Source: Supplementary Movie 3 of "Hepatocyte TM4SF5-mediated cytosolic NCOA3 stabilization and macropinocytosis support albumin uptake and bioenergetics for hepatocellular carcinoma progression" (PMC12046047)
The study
The authors use human liver cancer cell lines with the membrane protein TM4SF5 knocked out, then put back as the wild-type or a mutant (A132V) form, and test how the cells change shape and handle nutrients, such as albumin and glucose, when serum is withdrawn and nutrients are added back.

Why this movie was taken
It is one of three matching movies (knockout control, wild-type, A132V). Here Huh7 knockout cells stably carrying wild-type TM4SF5 sit on collagen I and were transfected with EGFP-AKT-PH (green), a probe that binds the lipid PIP3 where it builds up at the plasma membrane. Single confocal panel, 200 by 200 pixels, showing part of one cell and its edge. Live imaging in serum-free medium at 37°C; the main text says filming began just after albumin was added to glucose-containing serum-free medium. The paper states 15 s intervals for 20 min, but the file's frame count does not clearly match this. No clock or scale bar is visible in the frames supplied.

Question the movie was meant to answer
How does the edge of a cell with wild-type TM4SF5 behave over time under these conditions, and where is the green probe?

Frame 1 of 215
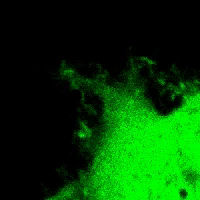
This Huh7 liver cancer cell, carrying wild-type TM4SF5, a four-pass membrane protein, is attached to collagen I through an edge that can extend, fold and withdraw. In many cells, PI3K makes PIP3 at the inner face of the plasma membrane, helping Rac and actin to build ruffles; some ruffles close into macropinosomes that swallow fluid and dissolved protein such as albumin. EGFP-AKT-PH drifts through the cytosol until it binds PIP3 (or the related PI(3,4)P2), so local enrichment at the membrane can report PI3K activity. The experiment asks how this edge behaves without serum, just after albumin is added to glucose-containing medium.

The cell already has an irregular, folded margin. Most probe fills the thick cell body, where the signal is near saturation and could hide membrane binding, and it fades into thin protrusions. Small patches and curved strands at their tips stand out above the dim lamella, probably ruffles with PIP3, though stacked membrane or extra cytoplasm would also look brighter. A deep bay between two protrusions contains similar strands; one plane cannot show whether it is a forming cup or just a gap. Round probe-free spots inside the body are probably vesicles or lipid droplets. One frame cannot show whether the edge is advancing.

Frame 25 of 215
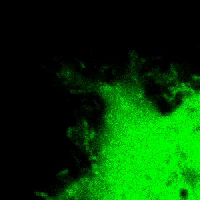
The cell reworks its thin margin while its thick body stays almost in place, so local actin turnover is probably folding and withdrawing small sheets rather than driving the whole edge forward. On the outer flank, a compact probe-rich patch gradually loosens into an open group of curved strands, as a ruffle might when it unfolds or splits. The neighbouring protrusion dims at its tip while cytoplasm looks denser at its base, suggesting that the sheet is thinning or drawing back, although loss of PIP3 or a tilt out of the focal plane would look similar. Lower along the flank, the body margin fills out a little and short, slender processes appear.

The deep bay stays open while the strands inside it rearrange into loops near one wall. That persistence makes a quickly closing cup less likely, and no new vesicle can be seen leaving it. The probe marks these folds only in patches, with no continuous membrane rim, so PIP3 enrichment remains unproven.

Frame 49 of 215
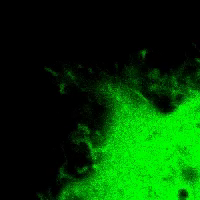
The cell keeps remodelling its ruffles, and on the outer flank it now arranges them around a pocket. The loose strands there are joined by new curved ones lower down, and together they partly surround a probe-poor space open to the outside. Actin-driven folds of this shape could become a macropinocytic cup, but the ring has not closed and no new vesicle enters the body; neighbouring folds around a gap would look the same.

In the deep bay, a strand first stretches across the opening, then loops into a small network and finally breaks up into diffuse patches near the mouth. The bay itself remains, which favours passing ruffles over engulfment there. Along its wall the probe now forms a short, sharp line, the best candidate so far for PIP3 at the membrane, though a fold seen edge-on is equally possible. The outer protrusion thins to scattered strands and the adjoining body margin recedes slightly, consistent with local withdrawal.

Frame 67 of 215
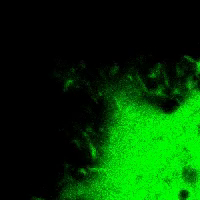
The cell takes its flank pocket apart rather than closing it. The curved strands around the pocket separate, and the upper ones gather into a short, dense fold close to the body, while a thin, straight process runs out just below. No new probe-free vesicle appears in the body beside them, so this looks more like a ruffle collapsing than a macropinosome being taken in, though closure outside this plane would be missed.

Below the pocket, the broad lobe that had filled out on the lower flank begins to thin, losing about 30% of its signal. Cytoplasm is probably draining back as the lobe flattens or detaches; the thick interior behind it holds its place.

At the bay, folds first bridge the mouth, then break up into a lattice of strands that leaves the inner bay open. The sharp line on its wall gives way to a strand lying farther out, over thinner cytoplasm, which favours a moving fold over a PIP3-rich wall. Beyond the bay, another loop surrounds a gap, but its inner side then fades. The shoulder between flank and bay thins and the outer protrusion loses its farthest strands, probably through local actin disassembly and withdrawal.

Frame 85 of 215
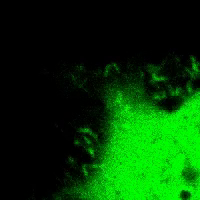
The cell starts new ruffles where older ones had collapsed, so the flank looks like a recurrent ruffling site and the collapse I described earlier was only a pause. The short, dense fold there opens into nested curved strands, probably because Rac-driven actin assembly is pushing fresh membrane outward. The straight process below it ends up with a hooked tip, and the lower-flank lobe beside it goes on thinning, so this edge ruffles while it retreats.

On the upper margin, the cell curls a faint patch into a hook, then a small ring around a probe-poor centre. This is its best cup candidate so far, but it ends as an open arch with no vesicle beside it, suggesting failed closure or a fold leaving the focal plane. The bay's lattice condenses into a short bar and separate patches, leaving the bay open. The far protrusion fades further.

The probe sharpens on these new folds, consistent with local PIP3, though doubled membrane would also brighten them. Each image is held for six frames, so the apparent jumps do not give the ruffles' real speed.

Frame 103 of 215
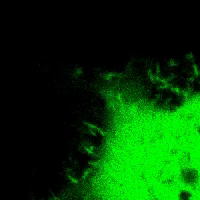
The cell makes its most complete cup-like shape so far on the flank, then opens it again. The nested strands first curl into a nearly closed ring, which becomes a hook above a small loop and finally splays into straighter strands, with a V-shaped fold below. No probe-free vesicle appears beside them, so curling alone has not led to visible uptake. Actin could be bending these ruffles faster than their rims can fuse, or a ring could close above or below this plane.

Below this site, the lower-flank lobe reaches its faintest point before regaining a little signal, so most of its dense cytoplasm has now withdrawn into the body.

At the bay, patches appear inside while the outer folds lengthen, and then one oblique strand runs across the mouth to the far wall. It partly encloses the bay, but similar bridges broke up earlier. The arch on the upper margin flattens into a short bar, which favours a sinking fold over a closing cup. The probe stays brightest along these thin strands, consistent with local PIP3 but not proof of it, while the thick interior barely moves.

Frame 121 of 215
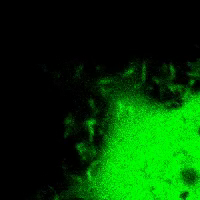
The cell is shifting ruffling to new places along its edge and still completes no visible uptake. On the flank, the splayed strands bend into two hooks and then gather into a cluster around probe-poor gaps, with a strand down the middle. This cluster breaks into separate patches, the farthest lying well out from the body. Just below, a new curved rim arches from the body margin around a rounded area of intermediate brightness. It could be a cup's wall, but the probe inside suggests it may equally be a bulge or a fold over thin cytoplasm.

At the shoulder, a strand curls into a chevron, then shortens into a bar deeper over the body as the cytoplasm around it thins. This is probably a ruffle sweeping inward and folding back. The upper bar spreads along the lamella's edge, then splits, so probe marks this rim only briefly. The bay's bridge breaks as expected, leaving upright strands. Such rapid turnover suggests short-lived actin assembly, perhaps with local PIP3.

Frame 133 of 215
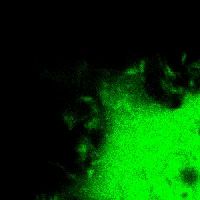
The cell refills the shoulder that had been thinning, so retreat there was temporary. The bar over the body loosens into patches while the strand at the lamella's corner bends into a hook along its outer edge. The hook then disappears as more diffuse probe spreads into the shoulder. Cytoplasm has probably flowed into a thickening sheet, or the ruffle has flattened back onto it; this broad signal says little about PIP3.

On the flank, the cell breaks up the curved rim, leaving a spot and a short strand beside a fuller body margin. No new vesicle appears inside, which favours a passing fold or bulge over a cup. The cluster above shrinks into compact patches, some loosely surrounding a gap, and a thin process reaches out from the lower lamella. Strands inside the bay clear from its floor and gather along its far side, leaving it more open. The small probe-free spot deep in the body fades, probably by shifting out of focus.

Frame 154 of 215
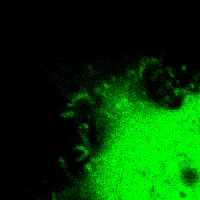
The cell sharpens diffuse patches on its flank back into thin, curved ruffles, a new round of remodelling at this recurrent site. Two patches first become short bars. The upper one then bows into an arch over a probe-poor space, while a lower patch opens into a C-shaped fold facing away from the body. The slender process from the lower lamella swings upward and thickens at its tip, so it now faces the C across a gap. Actin assembly probably bends these sheets, and PIP3 could help sustain it, but folds seen edge-on would look just as sharp.

At the bay, the strand at the lamella's corner lengthens and curls over part of the mouth, while faint specks reappear inside; the clearing I described was temporary. Neither arch closes, and no new vesicle appears in the body. Thin cytoplasm fills in a little between the upper-flank ruffles and the body, so the shoulder side of this edge thickens slightly behind the folds, while the dense body margin lower on the flank hardly shifts. The ruffles are therefore curving without carrying the thick body forward.

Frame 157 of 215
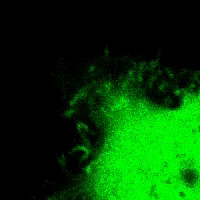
The cell is already dismantling several of the folds it had just sharpened, so these ruffles are short-lived, although the C-shaped one persists. On the upper flank, the arch straightens into an oblique bar, opening rather than closing over its probe-poor space. The C lower down keeps its curved rim but now forms a hood, while the slender process opposite it dims and its stalk fades, leaving the gap between them open. The process has probably withdrawn or left the focal plane, which makes joint enclosure less likely.

At the bay, the curling corner strand breaks into patches, and the specks inside become clearer, as when earlier bridges fell apart. A small spike also appears beyond the upper lamella, perhaps a filopodium or a ruffle tip seen edge-on. The probe loses its sharp line where the corner strand breaks up; PIP3 turnover and simple unfolding would both do this. No new vesicle appears nearby, and the thick body holds its place.

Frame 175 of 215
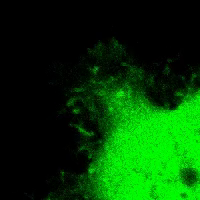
The cell now pushes a thin sheet outward from its upper lamella, the clearest local advance so far. Faint probe first fills in around the base of the spike, then forms a dome, and finally a broader, ragged-edged sheet reaches beyond the old margin. The spike was therefore probably an early protrusion, perhaps a filopodium, with branched actin then spreading membrane around it. The sheet has no sharp rim, but its leading part forms a broad band about twice as bright as the probe-poor zone between it and the lamella. A sheet that simply tapered outward would dim toward its edge, so the front is probably lifted, folded or enriched in PIP3.

On the flank, the C-shaped hood shrinks to an angular hook and then to faint remnants, failing to close. The small arch above it flattens into a bar that thins and lengthens, while the uppermost bar breaks up and a new small hook appears around a gap. The opposing process briefly returns as a compact spot, so it had not fully withdrawn. The bay loses most of its strands and opens further. No new vesicle appears, and the thick body hardly moves.

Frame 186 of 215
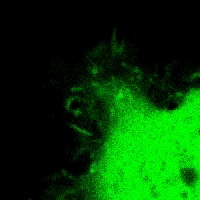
The cell builds another cup-like fold on its flank. The small hook curves down to meet the spot below it, forming a C around a probe-poor pocket that stays open toward the body. Bars lie above and below it, and the lower one is now straighter. Actin probably bends the sheet here again, and the probe along the curve is consistent with PIP3, but a folded membrane would look the same. No vesicle has formed beside it, and earlier rings at this site reopened.

The new upper sheet keeps about the same width and brightness, but a slender spike now extends beyond it from a brightened base. Bundled actin, as in a filopodium, probably reaches farther than the sheet, which has paused rather than retreated. In the bay, a faint fold slopes from the far wall toward the floor, partly fencing off a small dark pocket. Cytoplasm beyond that wall clears, leaving a separate strand outside the body. The changes arrive in a single image step, so their order cannot be read.

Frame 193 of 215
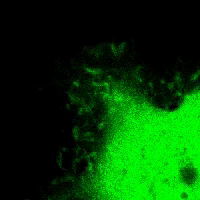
The cell lets its C-shaped flank cup fall apart and moves ruffling to the lower flank, so this is another fold that curls without visible uptake. The C first breaks into irregular patches around smaller gaps, then leaves faint remnants, while the straight bar below it bends into a wedge and splits up. Lower down, a thin strand appears well outside the body, then curved strands frame two probe-poor spaces. The one nearer the body is almost encircled, making it the new cup candidate. It occupies part of a notch that was already open, though, so folds bridging the notch are as likely as a macropinosome forming.

The long spike on the upper sheet shortens to a pair of points, so that extension was brief. Just inside, one patch sharpens into a bar and a strand at the shoulder bends into a hook, probably new actin-driven folds, with PIP3 still possible but unproven. The bay's sloping fold breaks into spots, yet the small pocket at its floor remains.

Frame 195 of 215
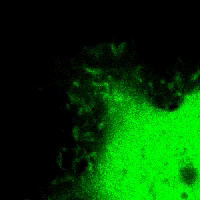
The cell shows no visible change over this short interval: the folds framing the lower-flank gap, the hook at the shoulder, the bar inside the upper sheet and the pocket at the bay floor all keep the same shape and probe signal. Because even the fine speckle of the probe repeats, this is almost certainly the same image shown again rather than a real pause in ruffling. It therefore says nothing about whether the nearly encircled gap is a stable cup, whether actin turnover has slowed, or whether PIP3 persists on these folds. The new cup candidate stays untested until the next distinct image.

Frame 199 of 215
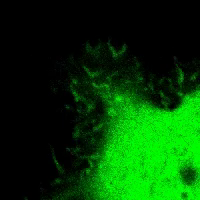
The cell opens its newest cup candidate on the lower flank, so this fold also curls without visible uptake. The inner gap loses its outer wall, leaving short strands on the body side, while the outer curved strand is replaced by a thin, nearly straight one leaning away from the cell. No probe-free vesicle appears in the body beside them, which favours folds bridging a notch.

Elsewhere the cell sharpens its thin edges. The pair of points on the upper sheet becomes a crisp V, with fainter points beside it, suggesting a scalloped margin supported by actin bundles. Patches on the bay's far wall are replaced by a long, slender strand reaching outward, and a new fold crosses the bay floor beside the small pocket. Actin assembly probably drives these shapes, with PIP3 possible along them. Just inside the shoulder, two probe-rich spots become more compact; lacking dark centres, they look more like folded membrane or dense cytoplasm than macropinosomes.

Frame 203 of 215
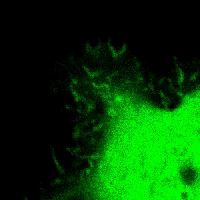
The cell shows no visible change over this interval. The V on the upper sheet, the slender strand on the bay's far wall, the fold beside the pocket at the bay floor and the thin outlying strand on the lower flank all keep their shape and probe signal. Even the fine speckle within the thick body repeats, so this is almost certainly the same image held over, as happened earlier, rather than a real pause in actin turnover.

It therefore cannot show whether the V is held up by stable actin bundles, whether the bay-floor fold will close off its pocket, or how long any PIP3 lasts on these strands. The probe-free spots deep in the body are also unchanged, which for the same reason is no evidence for or against vesicle uptake.

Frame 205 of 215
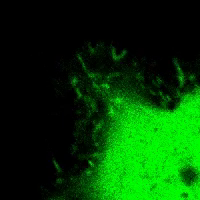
The cell keeps ruffling, drawing some thin edges back while extending one fold outward. In this distinct image, the V on the upper sheet persists, but its arms shorten and its base lies slightly closer to the body. This fits a brief fold or scalloped edge withdrawing as actin disassembles, and weakens my suggestion of stable bundles holding up the margin. The shoulder behind the sheet also thins, losing about a sixth of its signal, so cytoplasm is probably draining back there too. Just inside the sheet, the short bar lengthens into a straight strand reaching toward its edge, probably through actin assembly, though a fold turning edge-on would look the same. The shoulder hook beside it condenses into a compact patch, and the lamella's corner strand breaks in two.

On the flank, the outlying strand shortens and most folds fade. The bay-floor pocket narrows beneath a speckled fold, but no probe-free vesicle appears beside it, so uptake remains unshown. The far-wall strand survives. Probe still marks these strands patchily, so local PIP3 remains possible but unproven.

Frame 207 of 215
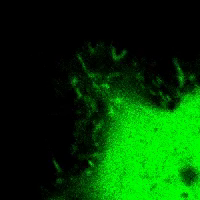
The cell shows no visible change over this interval. The shortened V on the upper sheet, the straight strand just inside it, the slender strand on the bay's far wall and the narrowed pocket at the bay floor all keep their shape and probe signal. The speckle of the probe in the thick body also repeats, so this is almost certainly the last distinct image held over rather than a real pause in actin turnover.

It therefore leaves the latest questions open: whether the V goes on withdrawing, whether the straight strand is a growing ruffle or a fold turned edge-on, and whether the speckled fold seals the bay-floor pocket or breaks up as earlier folds in the bay did. The unchanged probe on these strands likewise says nothing about how long any PIP3 there lasts.

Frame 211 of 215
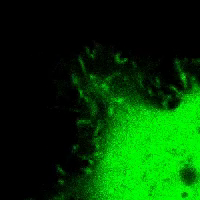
The cell draws back part of its upper sheet while folds gather around the bay-floor pocket. The sheet's visible area drops by about a fifth as the V contracts into a small hook, so the advance here is partly reversing, probably through actin disassembly. The straight strand inside it shortens and parts from the patch at its base, so it did not keep growing. The corner strand's two pieces now line up with the shoulder's diffuse patch in a chain, probably one ruffle re-forming along the edge.

At the bay, a short fold leans inward from the far wall above the pocket and a loop thickens on its other side, making this the current cup candidate. A gap remains and no vesicle lies in the body below it, so it may be only two folds flanking a recess, as with earlier candidates here. On the flank, a short bar appears pointing outward, perhaps a filopodium or an edge-on fold, and the outlying strand breaks into spots. The patchy probe still leaves PIP3 unproven.

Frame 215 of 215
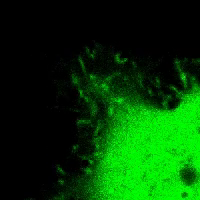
The cell shows no visible change over this last interval. The small hook on the upper sheet, the chain of patches along the lamella's corner, the short outward bar on the flank and the folds around the bay-floor pocket all keep their shape. The probe's fine speckle also repeats, so this is almost certainly the last distinct image held over rather than the end of ruffling. The final cup candidate therefore stays unresolved, with its gap still open.

Across the movie, this cell with wild-type TM4SF5 kept its thin margin turning over around a thick interior that stayed in place. Its lower-flank lobe thinned early, and its upper edge advanced late and then partly drew back. It repeatedly curled folds into cup-like shapes, yet no uptake was seen to completion in this plane. Probe often marked these folds, which fits local PIP3 and actin-driven ruffling, but thickness, folding and near-saturation in the body could explain much of the pattern. One cell cannot show whether TM4SF5 or albumin drives this behaviour.

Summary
This Huh7 cell, carrying wild-type TM4SF5, keeps a nearly stationary thick interior and continually remodels its thin margin. EGFP-AKT-PH could report PI3K-made PIP3 there, but most of it fills the cytoplasm. The file holds 36 distinct images, each shown for six frames. At the stated 15 s they would span just under 9 min; 20 min would need about 34 s between images. I therefore give frame numbers.

At frame 1 the margin already had folds, an outer protrusion and a deep bay. By frame 103 the outer protrusion had lost about three quarters of its signal, leaving a very faint sheet, and the lower-flank lobe had thinned markedly. The flank had also curled a nearly closed ring and reopened it. By frame 175 the cell had pushed a thin sheet beyond its old upper edge. The sheet held its ground, carried a spike (frame 186) and a V (frame 199), then shrank by about a fifth as the V became a hook (frame 211). The shoulder behind it thickened and later thinned. The bay persisted, with a shallower floor, while its folds turned over. No cup visibly produced a vesicle.

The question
The edge is persistently dynamic: ruffles form, curl, break up and reappear at the same flank sites (frames 1, 85, 103, 154, 186), with a local advance at frame 175. The probe is brightest in the thick body, where near-saturation could hide membrane binding. It also marks thin strands and patches along the margin (frames 103, 199, 215), but never as a continuous rim.

In the matching knockout movie, a broad, smooth lamella changes less than half as much between successive images as this margin does. The A132V cell ruffles almost as actively as this one. That contrast fits the movies' purpose, but there is one cell of each kind, with different shapes, and no albumin-free control, so it does not establish that TM4SF5 or albumin is the cause.

Ruffling alone does not show PI3K activity: in macrophages, blocking PI3K left ruffles forming but stopped them sealing into macropinosomes (PMC8355319). Repeated opening without visible uptake here could reflect failed sealing, or closure outside this plane.

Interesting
First, the advancing sheet's leading band is about twice as bright as the zone behind it (frames 169, 175). Simple outward thinning would give the reverse, and the knockout lamella dims gradually outward. PIP3 enrichment or an upturned edge could explain it. A co-expressed membrane marker and free fluorescent protein, then PI3K inhibition, would separate these.

Second, two probe-free compartments deep in the body behave differently. Both become larger in this plane until about frame 103. One then keeps growing and darkening, while its neighbour nearly disappears between frames 115 and 127 and later returns faintly. They could be vacuoles changing size, or lipid droplets moving through focus. Z-stacks with labelled albumin or dextran and a lipid-droplet dye would tell.

Third, a compact probe-rich spot inside the shoulder stays in nearly the same place in every image from frame 157 to 215 while strands around it turn over. It may be a collapsed ruffle or a signalling patch; a PIP3-binding-dead probe would test the second idea.

